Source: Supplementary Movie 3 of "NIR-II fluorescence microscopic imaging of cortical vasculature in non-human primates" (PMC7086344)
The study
The authors build two microscopes, one wide-field and one confocal, that detect second near-infrared (NIR-II, beyond 900 nm) fluorescence, and use them to image blood vessels of the cerebral cortex in living, anaesthetised, artificially ventilated adult rhesus macaques through a glass cranial window.

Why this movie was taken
It belongs to the wide-field part, which tests what fast imaging can record in cortical vessels. The clinically approved dye indocyanine green (ICG) was injected intravenously; it binds serum proteins and labels the blood, so brighter grey means more NIR-II signal. Excitation is a 780 nm LED, detection an InGaAs camera. Wide-field images also include out-of-focus light from above and below the focal plane. Single greyscale panel, 250 frames, with no printed clock or scale bar. The paper gives 25 frames per second for its wide-field imaging, but the rate, objective and depth for this file are not stated separately. The broad bright bands are large blood vessels; the paper does not identify the small dark or white specks.

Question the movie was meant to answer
What, if anything, changes over time in the fluorescence within large cortical vessels, where, and with what timing?

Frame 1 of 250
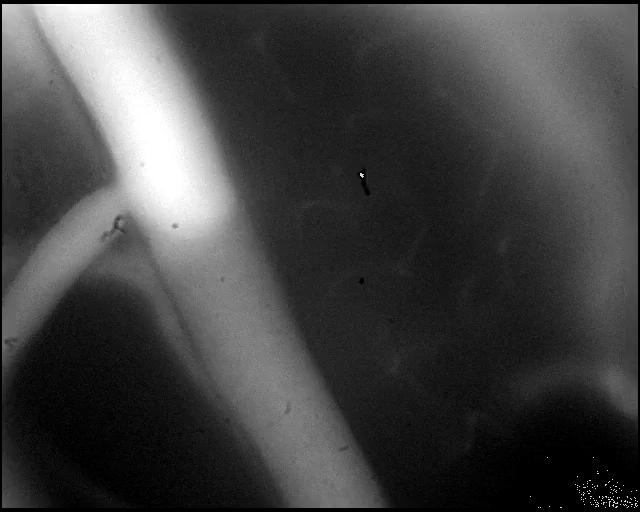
The cortex of an anaesthetised macaque is supplied and drained by large surface vessels, linked through arterioles, capillaries and venules within the tissue. Each heartbeat sends a pressure and flow pulse through this network, while ventilation alters venous pressure and can also shift the brain. Protein-bound ICG normally stays in plasma because the blood-brain barrier retains it, so its NIR-II signal reports labelled blood; local brightness also depends on vessel thickness, depth and focus. The movie asks whether that signal changes with flow or with the cardiac and breathing rhythms.

Labelled blood already fills the trunk and its side branch, while the tissue between vessels stays dark apart from faint, blurred traces, probably small vessels out of focus. The dye is not evenly distributed, however: one stretch of trunk is near saturation and ends in a rounded front just beyond the branch junction, while the rest of the trunk and the branch are several shades dimmer. Dye-rich blood may be meeting dye-poorer blood here, either as an arriving bolus or as opposing or merging streams. A fixed difference in vessel geometry or an overlapping vessel could look similar. One frame cannot give flow direction or separate artery from vein; movement of the front would support a blood boundary.

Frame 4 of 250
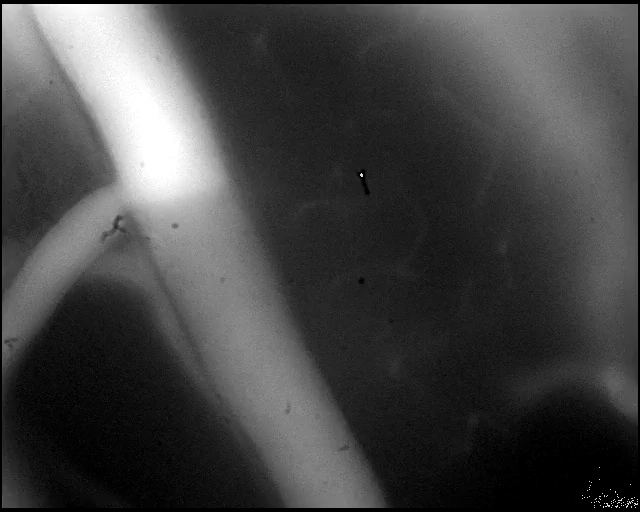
Dye-poorer blood surges up the lower trunk and shifts its boundary with the dye-rich column back toward the branch junction. The bright front retreats in each successive frame, by about a third of the trunk's width in total, while its rounded tip flattens into an oblique edge. Faint streaks in the dim blood run the same way at roughly a fifth to a quarter of the trunk's width per frame, so the blood itself is moving. The trunk walls hold their place, which argues against a fixed difference in vessel geometry and against a bolus simply advancing past the junction.

The dye-rich blood does not turn back: along its margins, where it is not saturated, streaks keep running toward the front. Two streams therefore converge here, and blood probably leaves through an outlet close to the front that is not resolved. The front would retreat when the dim stream takes a larger share of that outlet.

The lower trunk also brightens by about 5%, more than the tissue does, as if a pulse were filling it. At the reported 25 frames per second this took about 0.12 s, short enough to be part of a heartbeat, but only a repeat would show a rhythm.

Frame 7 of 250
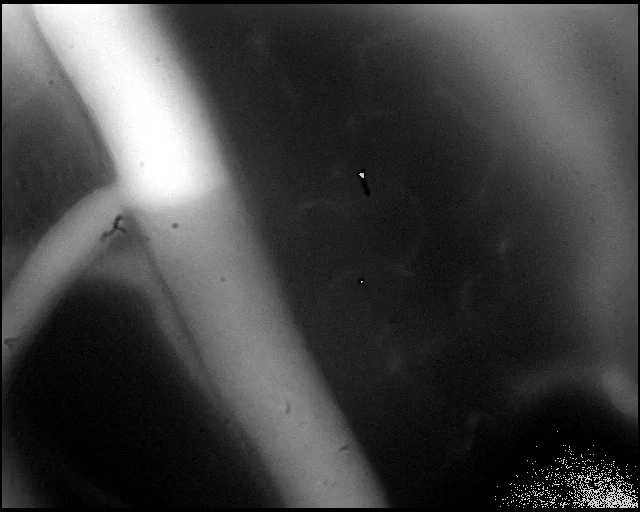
The dye-poorer blood reverses, and the dye-rich column begins to regain ground. The boundary retreats slightly further by frame 5, then creeps forward through frames 6 and 7, ending a few percent of the trunk's width beyond its frame 4 position, with its edge starting to bulge again. Streaks in the lower trunk slow, stop around frames 6 to 7 and start back away from the junction, so the dim blood is rocking within the lumen. The dye-rich blood still streams toward the front along the column's margin.

A turn beside the branch mouth fits two converging streams whose balance now tips toward the dye-rich side. At 25 frames per second it falls about 0.16 s into the movie, and the advance so far is slower than the retreat was. That could be a late phase of a cardiac pressure pulse, but one small reversal does not establish a rhythm.

The lower trunk keeps brightening through frame 6, which fits a vessel still filled by the pulse. At frame 7 trunk, branch and tissue all drop together in a single step, so a baseline change is likelier than local dye loss.

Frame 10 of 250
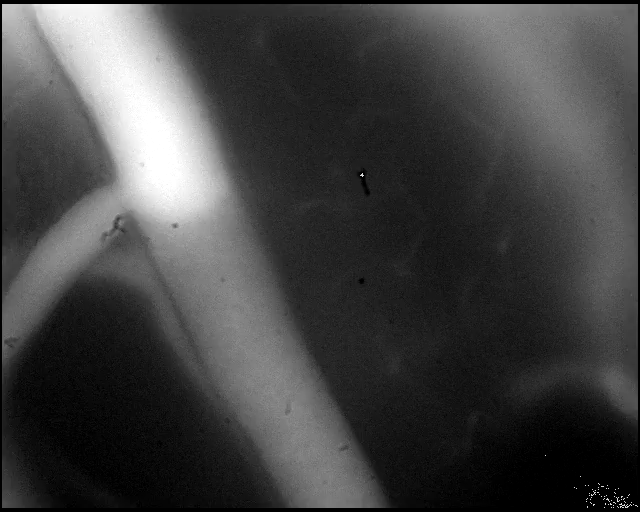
The dye-rich column keeps advancing while the dye-poorer blood flows back down the trunk, so the small reversal seen earlier has become sustained. The boundary moves the same way in each of the three frames, by roughly a seventh of the trunk's width in total, and its tip bulges again past the branch mouth. Streaks in the lower trunk now run away from the junction and quicken from frame to frame. The column has regained a little over half of what it lost, while the trunk walls barely move.

A retreat completed in about 0.16 s at 25 frames per second, followed by a slower recovery, resembles an arterial pulse: a quick systolic rise on the dim side, then a gradual fall. A pulse arriving slightly later on the bright side could do the same. Anaesthetised macaques often have beats of about half a second, so the timing is plausible, but a second retreat is still needed.

Tissue and vessels step up together at frame 10, supporting a baseline fluctuation rather than dye loss.

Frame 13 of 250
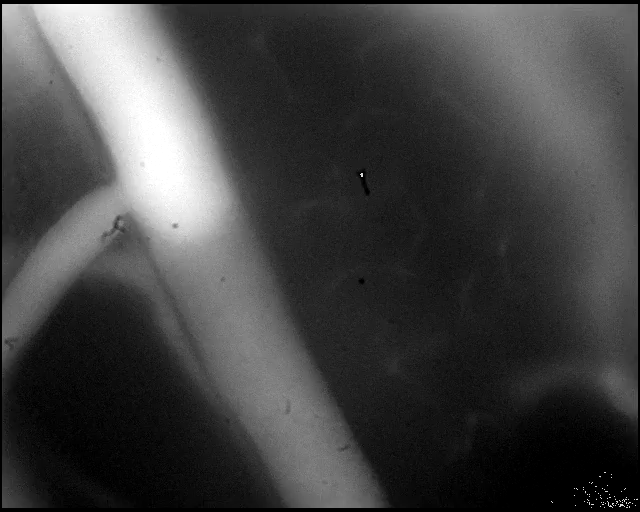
The dye-rich column keeps advancing as the dye-poorer blood recedes down the trunk, and the advance has not yet slowed. The boundary moves on in every frame, by roughly a sixth of the trunk's width in total, and overtakes a fixed dark speck that lay just ahead of it at frame 10. The trunk walls stay nearly still and the tip remains rounded, leading near mid-lumen, as expected when axial blood outruns blood slowed at the wall. Streaks in the dim trunk behave alike, moving faster along its axis than nearer its sides.

Adding up the earlier shifts, the boundary is now near its starting position: about 0.16 s of retreat and 0.32 s of recovery at 25 frames per second. That is close to the half-second beat suggested earlier, so one cardiac cycle may be nearly complete, but the next retreat must confirm it.

The branch stays dim although dye-rich blood spans its mouth, so it probably is not drawing from that column. It may deliver dye-poorer blood, or cross at another depth; where the meeting streams drain is not visible.

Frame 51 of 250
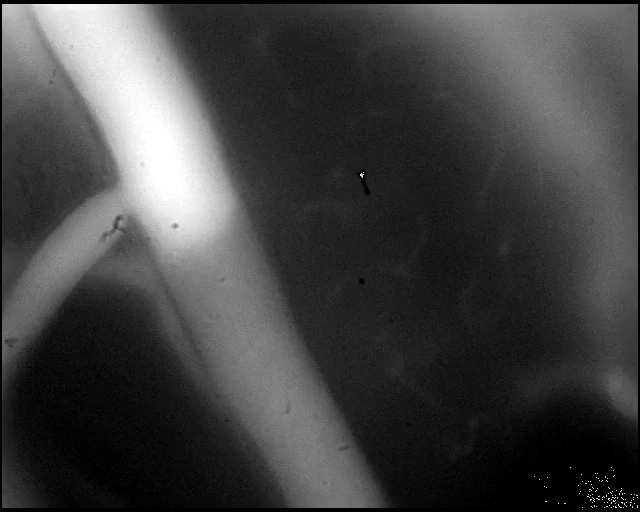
The boundary between dye-rich and dye-poorer blood oscillates at about heart rate. In the cycle ending here, dye-poorer blood surges up the trunk and the front retreats from frame 39 to a minimum near 43; the column then recovers more slowly through frame 51. That repeats the opening pattern, and the two minima, near frames 5 and 43, fit three beats of about half a second, or 120 per minute at 25 frames per second. Ventilation is usually much slower, so the cardiac pulse is the likely driver.

Successive retreats have become shallower: the front fell back about two fifths of the trunk's width in the first beat but three tenths here, so the balance has drifted toward the dye-rich side. The side branch has meanwhile shifted sideways by about a tenth of its own width, as a brain moving with ventilation might.

The dim blood mostly rocks in place: its streaks return almost to the same spot one beat later. Dye-rich blood keeps arriving along the column's margins, so it must leave near the front.

The whole-field dimming returns around the retreat with no matching local change in the branch, so a baseline shift remains likely.

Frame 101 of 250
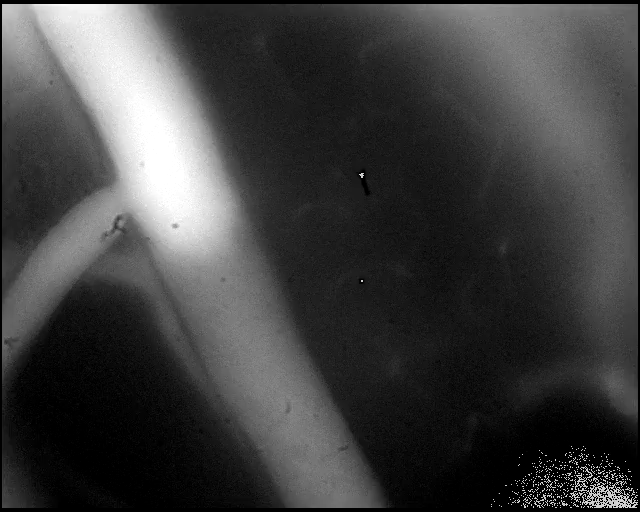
The cortical circulation keeps both blood streams converging on the junction, in a balance that pulses with each beat and also drifts between beats. In the latest beat the front retreats between frames 89 and 92 and recovers over about the next nine frames. Minima near frames 5, 43 and 92 fit a steady beat of about 12.5 frames, or 0.5 s at the reported rate, strengthening the cardiac explanation.

The depth of retreat varies much more slowly. It was shallowest near frame 56, at about a quarter of the trunk's width, and is now about two fifths, as deep as at the start. The side branch shifts sideways in step and has swung back to where it began, so one slow cycle lasts roughly 3 s. Ventilation, which can move the brain and alter venous pressure, is the likely cause.

Between frames 56 and 92 the streaks of dim blood end each beat nearer the junction, by roughly a fifth to three fifths of the trunk's width, whereas earlier they only rocked. Fresh dye-poorer blood is therefore entering, probably in breathing-linked surges, which helps explain why the boundary stays sharp. Both streams must drain near it.

The whole-field dimming appears by frame 91 and persists while the column recovers, which favours a baseline shift over a dye change.

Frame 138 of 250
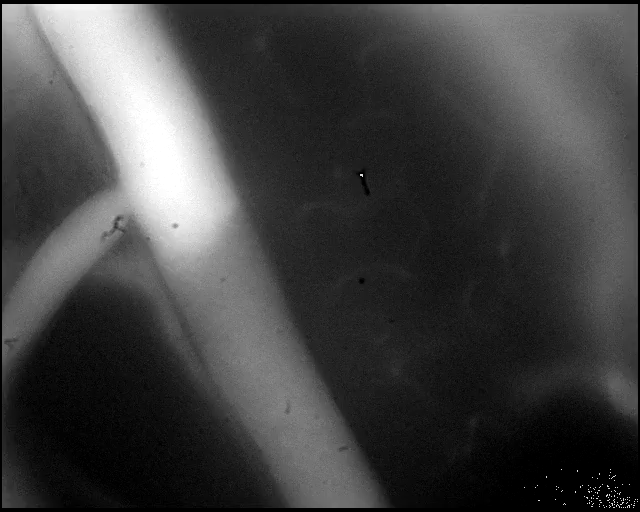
The two blood streams still meet beside the branch mouth and still pulse at the same rate, but the pulse has weakened. At frames 126 to 127 the dye-rich column reaches farther down the trunk than at any time so far; the next retreat, to a minimum near 131, covers only about a quarter of the trunk's width, against two fifths at frame 92, and the column is still advancing at frame 138. Counted from frame 5, this fits ten beats averaging about 12.6 frames, or 0.5 s at the reported rate.

Because the retreat is so shallow, the front never straightens. It keeps its lead on the branch side while dye-poorer blood extends farther up the opposite wall, leaving an oblique edge.

The side branch is again displaced as it was near frame 56, the previous time retreats were shallow, about 75 frames or 3 s earlier. A ventilation-linked change in pulse strength or venous pressure fits both. Streaks of dim blood show little net flow between beats from frame 92 to 131, so its supply seems to slacken in this phase.

Whole-field dimming here coincides with the minimum and switches off in a single frame at 134. That abruptness suggests a baseline step, even though it often begins near a retreat.

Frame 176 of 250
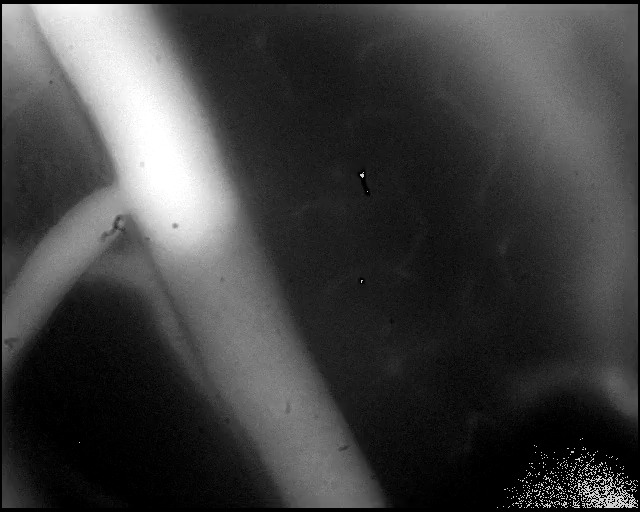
The dye-poorer stream has regained its strong pulse after about 7 s, while the dye-rich stream keeps flowing toward the junction. Retreats that were shallow near frame 131 are deep again by frames 155 and 167, where the front falls back about two fifths of the trunk's width in three frames and lies nearly straight across the lumen at the branch mouth; the column then refills over the next nine. Counted from frame 5, this fits thirteen beats of about 12.5 frames, so the roughly 0.5 s cardiac rhythm continues.

The deep retreats return about 75 frames after those near frames 80 to 92, the side branch has swung back with them, and dim blood again moves in toward the junction from beat to beat. This repeat strengthens a ventilation rhythm of about 3 s. The front is rounder again in frame 176, so the oblique edge at frame 138 was probably part of that cycle.

The front sweeps past the branch mouth, yet no dye-rich blood enters the branch and no dim streak trails from it into the column. The branch therefore probably exchanges little blood here, or crosses at another depth.

Whole-field dimming starts near the minimum but persists through the recovery, again favouring a baseline fluctuation.

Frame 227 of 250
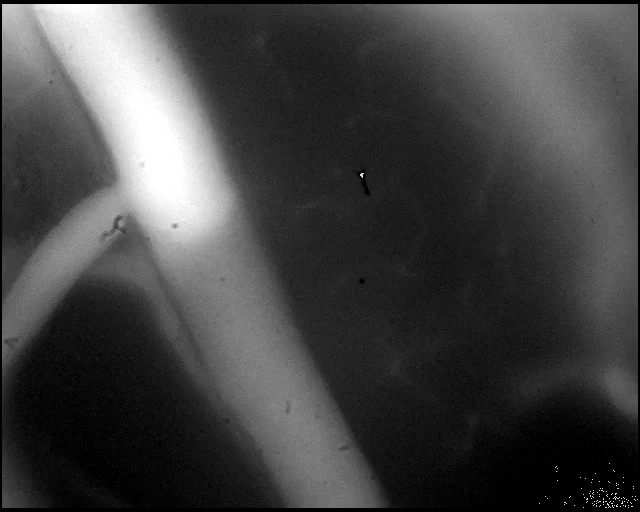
The two streams keep converging after about 9 s, with the dye-poorer pulse weak again for much of this stretch. Retreats become shallower to about frames 206 to 219, and in the latest beat the front falls back only about a quarter of the trunk's width, from near full reach at frame 215 to a minimum at 218 to 219, before the column refills slowly through frame 227. Counted from frame 5, this fits seventeen beats of about 12.6 frames, so the 0.5 s cardiac rhythm has stayed steady.

This is the third run of shallow retreats, about 75 frames after the last, and the side branch is again displaced the same way. Around frames 193 to 206 the dim blood rocks with almost no net movement. A breathing-linked change in its inflow remains the simplest reading.

The lower trunk brightens by several percent with each retreat and fades as the column recovers, probably because the pulse distends it, but it gains no lasting dye.

Even at its minimum, the column spans most of the branch mouth, yet the branch stays dim and shows almost no such pulse in brightness. This strengthens the view that they exchange little blood or lie at different depths, although near-saturation could hide a thin inflow.

No obvious whole-field dimming accompanies this retreat, so that dimming is not a necessary part of each pulse.

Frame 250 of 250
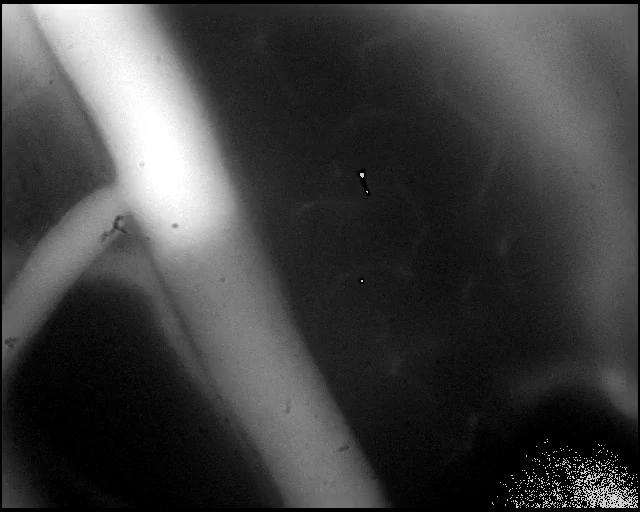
The cortical vessel ends the movie with the two blood streams still meeting beside the branch mouth and the dye-poorer pulse strong again. From near full reach at frames 238 to 239, the front falls back about two fifths of the trunk's width to a nearly straight edge at frames 242 to 243. By frame 250 the column has refilled past the branch mouth with a rounded tip, to about the same reach as in frame 227 at a matching point in the beat. Counted from frame 5, this fits nineteen beats of about 12.5 frames, or 0.5 s.

Deep retreats have now returned a third time, about 3 s after the last, with the side branch swung back and dim blood moving in toward the junction between beats. Over 10 s the main change is thus a boundary that pulses with each beat, more strongly in one part of a slower, probably ventilatory, cycle. The two streams converge on an outlet that is not resolved, so neither takes over and no mixing is obvious. Strong pulsation suggests an arterial connection, but veins can pulse too.

Whole-field dimming returns by frame 243 and outlasts the refilling; the white specks spreading in the darkest corner probably reflect pixel values falling below range, supporting a baseline shift.

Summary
Two blood streams with different ICG content converge in this cortical trunk and meet beside a branch mouth. In each beat dye-poorer blood surges up the lower trunk and the front of the dye-rich column falls back within about three to four frames (0.12–0.16 s); the dim blood then recedes and the column regains the ground over about nine frames. Twenty retreat minima, from frame 5 to frame 242, give a mean beat of 12.5 frames, or 0.5 s at the assumed 25 frames per second, so a cardiac pulse is the likely driver. Dye-rich blood keeps streaming toward the front along the column's margins even during retreats, so it is not pushed backward and must leave near the front. The lower trunk also brightens by about 5% with each retreat, probably as the pulse distends it.

A slower rhythm modulates the beats. Retreats are deep near frames 5–17, 80–92, 155–167 and 230–242 (about two fifths of the trunk's width) and shallow near 56, 131 and 206–219 (about a quarter). The cycle is about 75 frames, or 3 s. The side branch swings sideways by about a tenth of its width in step, so ventilation is the probable cause. Dim blood moves toward the junction mainly from the end of the shallow phase through the deep one, and otherwise rocks almost in place.

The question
The movie answers this clearly for what changes and where. The boundary between dye-rich and dye-poorer blood moves back and forth along the trunk at the branch junction, and the dim trunk pulses slightly in brightness. The branch shows almost no beat-linked brightness change, and neither trunk segment gains or loses dye lastingly. Frames 1–13, 39–51, 88–101, 164–176 and 239–250 show single beats, and the kymograph shows them all. The timing is clear in frames (a 12.5-frame beat with a fast retreat and slow recovery, plus a roughly 75-frame modulation in depth), but seconds depend on the unconfirmed frame rate. The cause is only partly answered, because there is no ECG or ventilator trace. Flow direction can be read from streaks in both trunk segments but not in the branch. Whole-field dimming switches in single-frame steps, usually near a retreat but not at every one, and is probably a baseline shift.

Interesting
1. The depth of retreat, the branch's sideways motion and the inflow of dim blood share a cycle of about six beats. Ventilation could be altering venous pressure or pulse strength; 20 breaths per minute is plausible, although one macaque protocol starts at 8–10 (PMC5604963). I am fairly confident the rhythm is real, as about three cycles are seen in two independent measures, and less so of its source. Recording airway pressure and ECG, then changing the ventilator rate or briefly pausing it, would test this.

2. Two converging streams stay distinct for 10 s: the dye-rich one flows steadily, while the dim one mostly rocks with a weak net inflow. They could be opposing collateral arterial supplies or venous streams converging on a hidden outlet. The convergence is secure, but the outlet and vessel type are guesses. Confocal depth scans and the order of dye arrival in each vessel after a new bolus would show sources and outlet.

3. The branch stays dim while dye-rich blood sweeps past its mouth, moves more with the slow rhythm than the trunk does, and lacks the trunk's pulse in brightness. It may cross at another depth, exchange little with the trunk, or deliver dye-poorer blood. The first two fit best, but near-saturation could hide thin inflow. Depth imaging and lower exposure during a fresh injection would separate them.

